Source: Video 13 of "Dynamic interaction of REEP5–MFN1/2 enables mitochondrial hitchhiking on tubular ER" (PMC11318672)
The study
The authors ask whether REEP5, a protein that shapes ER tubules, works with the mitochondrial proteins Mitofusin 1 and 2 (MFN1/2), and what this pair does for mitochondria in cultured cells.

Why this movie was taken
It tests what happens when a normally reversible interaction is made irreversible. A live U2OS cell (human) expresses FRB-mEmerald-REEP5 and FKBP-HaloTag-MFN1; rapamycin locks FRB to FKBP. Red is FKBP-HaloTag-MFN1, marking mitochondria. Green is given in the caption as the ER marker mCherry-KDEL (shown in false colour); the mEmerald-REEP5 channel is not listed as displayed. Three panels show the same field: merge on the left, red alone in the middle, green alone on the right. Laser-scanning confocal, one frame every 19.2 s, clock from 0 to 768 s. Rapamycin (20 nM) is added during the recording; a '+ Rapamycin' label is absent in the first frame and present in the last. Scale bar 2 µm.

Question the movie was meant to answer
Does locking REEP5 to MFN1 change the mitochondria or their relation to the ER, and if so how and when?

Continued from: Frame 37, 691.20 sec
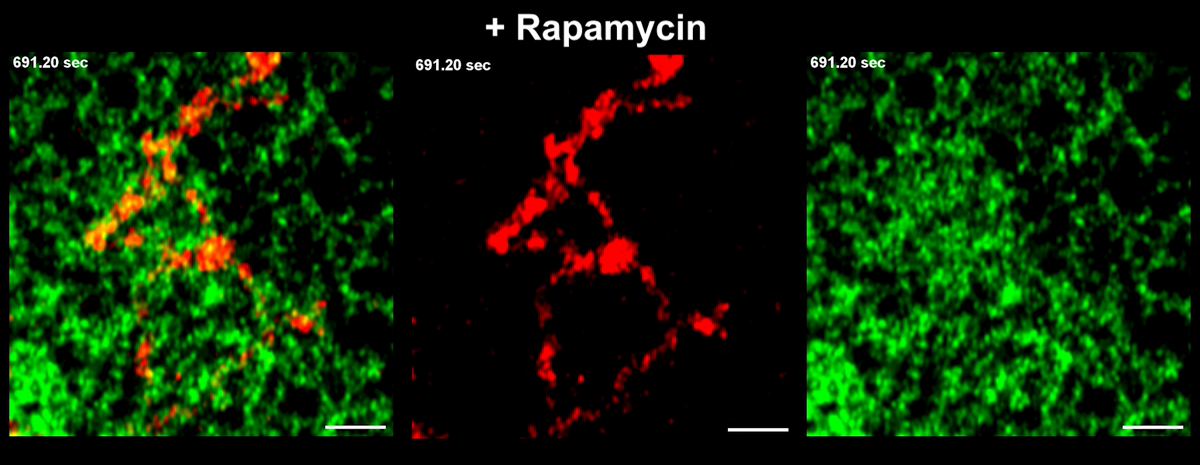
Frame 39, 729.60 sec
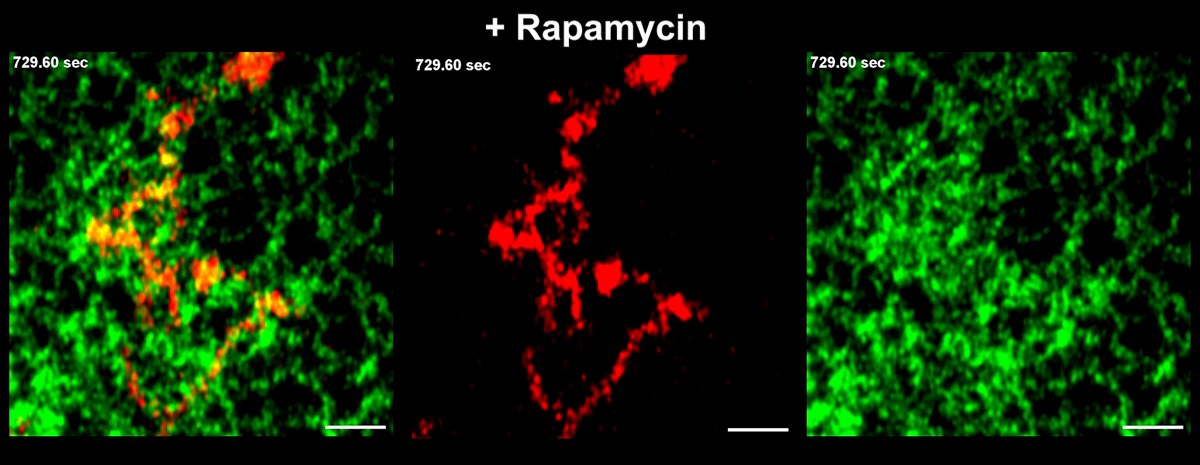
The mitochondrial net swaps connections about 655 to 690 s after rapamycin was first labelled, so its branched form outlasts its individual polygons. At 710 s thin strands from the upper body and leftmost clump nearly close the second polygon against the central knot, and the lower ring's left side thickens just below it. By 729 s the knot is compact and linked only by a few beads toward the lower strands, and that left-side material, now a forked branch, joins the leftmost clump, where a smaller loop surrounds ER. The lower ring is open at its upper left, which weakens my earlier view that its outline resists collapse. Its right side and base instead fill into a beaded V, while the upper process thins and gaps below the top cluster.

Links to sliding ER tubules could drag branches between partners, but motor pulling with MFN1 tethering could too, and fusion is unproven. The ER brightens around the leftmost clump, as it did transiently before. Along strands its excess is about 40% at 710 s but only about 15% at 729 s, so closeness to the ER fluctuates as links are exchanged.

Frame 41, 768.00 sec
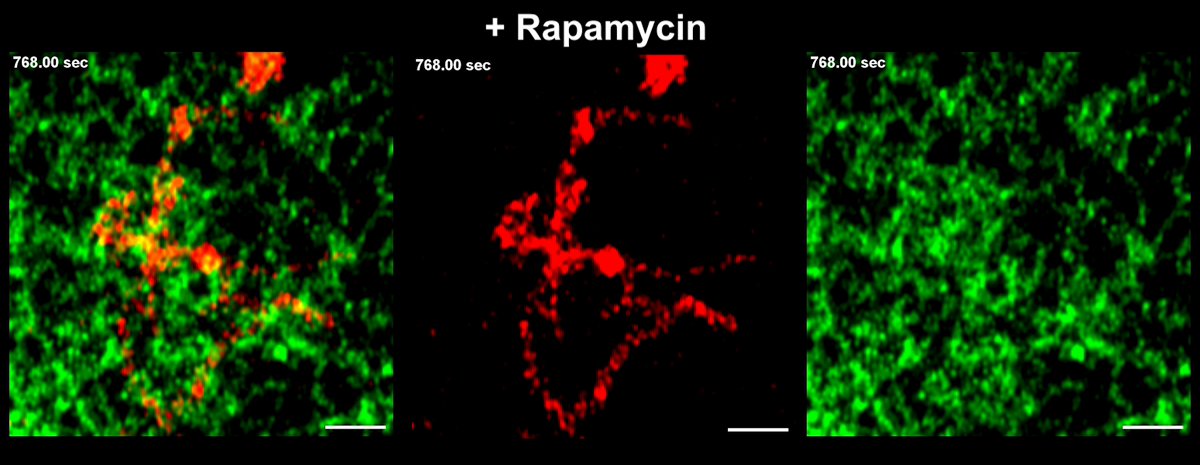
The mitochondria rebuild the net in the last 40 s, about 690 to 730 s after rapamycin was first labelled. By 749 s beads again link the central knot to the leftmost clump's branches and the lower V. By 768 s a thicker bridge joins knot and clump, so the knot's isolation was brief. The lower ring again surrounds ER, about 9 µm², though its sides are beaded and gapped: its layout recurs while its links turn over. The leftmost clump opens into small loops, and the knot sends out a thin, beaded strand. The upper process, still linked to the top cluster at 749 s and bearing a beaded side arm, loses that link by 768 s and carries an arm on the opposite side; the top cluster stays compact.

Compared with the clumps and short chains at the start, much of this mitochondrial material is now a thin, branched net. Long strands emerged about 270 s after the rapamycin label, but large loops only after about 575 s. Total strand length had stopped rising steadily by 192 s, so the later change is mainly in how strands connect. Locked REEP5 probably helps ER tubules hold MFN1-bearing membrane, since the ER is still 25 to 30% brighter along strands, but without an unlocked control, motor pulling and MFN1 tethering remain possible.

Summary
REEP5 helps curve ER membrane into tubules, and MFN1 sits in the mitochondrial outer membrane. Rapamycin should turn their brief meetings into lasting links. At 0 s, mitochondria form clumps and short beaded chains within an ER mesh. After rapamycin is labelled at 38.4 s, they keep moving, and for about four minutes their shapes do not separate locking from that baseline: at 192 s the central mitochondria have folded into a knot while the top cluster extends an arm. From about 307 s, thin strands spread between clumps. One long connection recurs through 499 s as thicker parts stretch into bars. From 595 s branches and small polygons appear, and at 614 s a beaded ring encloses about 10 µm² of ER-filled cytoplasm. The ring opens at 729 s, then largely re-forms by 768 s, so the net outlasts its individual links. Some clumps stay compact. The ER keeps its shifting mesh, but along thin strands it is on average about 25% brighter than just beside them after rapamycin, against no excess at 0 and 19 s; in clumps it is about 1.5 times brighter before and after. ER tubules probably help hold or draw out MFN1-bearing membrane, but motors and MFN1 tethering could contribute.

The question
The movie answers partly. Mitochondria do change after rapamycin: clumps and short chains (0 and 192 s) give way to long strands (307 to 499 s) and then a branched, polygonal net (595 to 768 s). The change is gradual, reversible in its details and incomplete, and it is more a rewiring than a steady growth in strand length. Their relation to the ER changes modestly: thin strands come to overlap brighter ER from 38 s onward, well before the net. This supports closer pairing but does not resolve contact, and REEP5 is not displayed. Cause is unproven. This is one cell with only two undrugged frames, focus shifts can mimic new strands, and rapamycin itself inhibits mTORC1. Other movies of the study urge caution. In cells with MFN2 and REEP5 but no lock, mitochondria already form long, mobile, branching tubules. A cell in which REEP5 was locked to MFN2 was already networked at 0 s, with a smaller, noisier rise in strand overlap. Matched controls lacking FRB or FKBP are needed.

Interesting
1. ER overlap with strands may precede the change of shape. The excess appears in the first labelled frames and lasts, while large loops wait until 614 s. I am fairly sure it lasts and less sure that rapamycin started it, because the baseline is so short. Imaging for several minutes before the drug, with REEP5 displayed and a DMSO control, would test it.

2. The strands are beaded, and what fills them is unknown. Stretched tubules in other cells usually carry both membranes, but about a fifth lack matrix (PMC10998583). In this study's bleaching movie of REEP5–MFN1 locked cells, a matrix marker runs along thin threads, so most strands here probably contain matrix. MFN1 also gathers in puncta at ER contacts in other cells (PMC9725753), but beading precedes the drug here, so locking is not its only cause. Imaging matrix, outer membrane and REEP5 together at super-resolution would separate MFN1 clusters, swellings and fragments.

3. The net's layout recurs while its links turn over: a side branch that came and went from 384 s later becomes one side of the ring, and the ring opens and re-forms between 729 and 768 s. A lasting track, either ER tubules or microtubules, may guide regrowth; KIF5B drives thin mitochondrial tubules mostly at ER contacts in other cells (PMC7478960), so the two need not be alternatives. I am moderately sure of the recurrence and unsure of the guide. Faster volumetric imaging with microtubules labelled, then nocodazole added after locking, would test it.

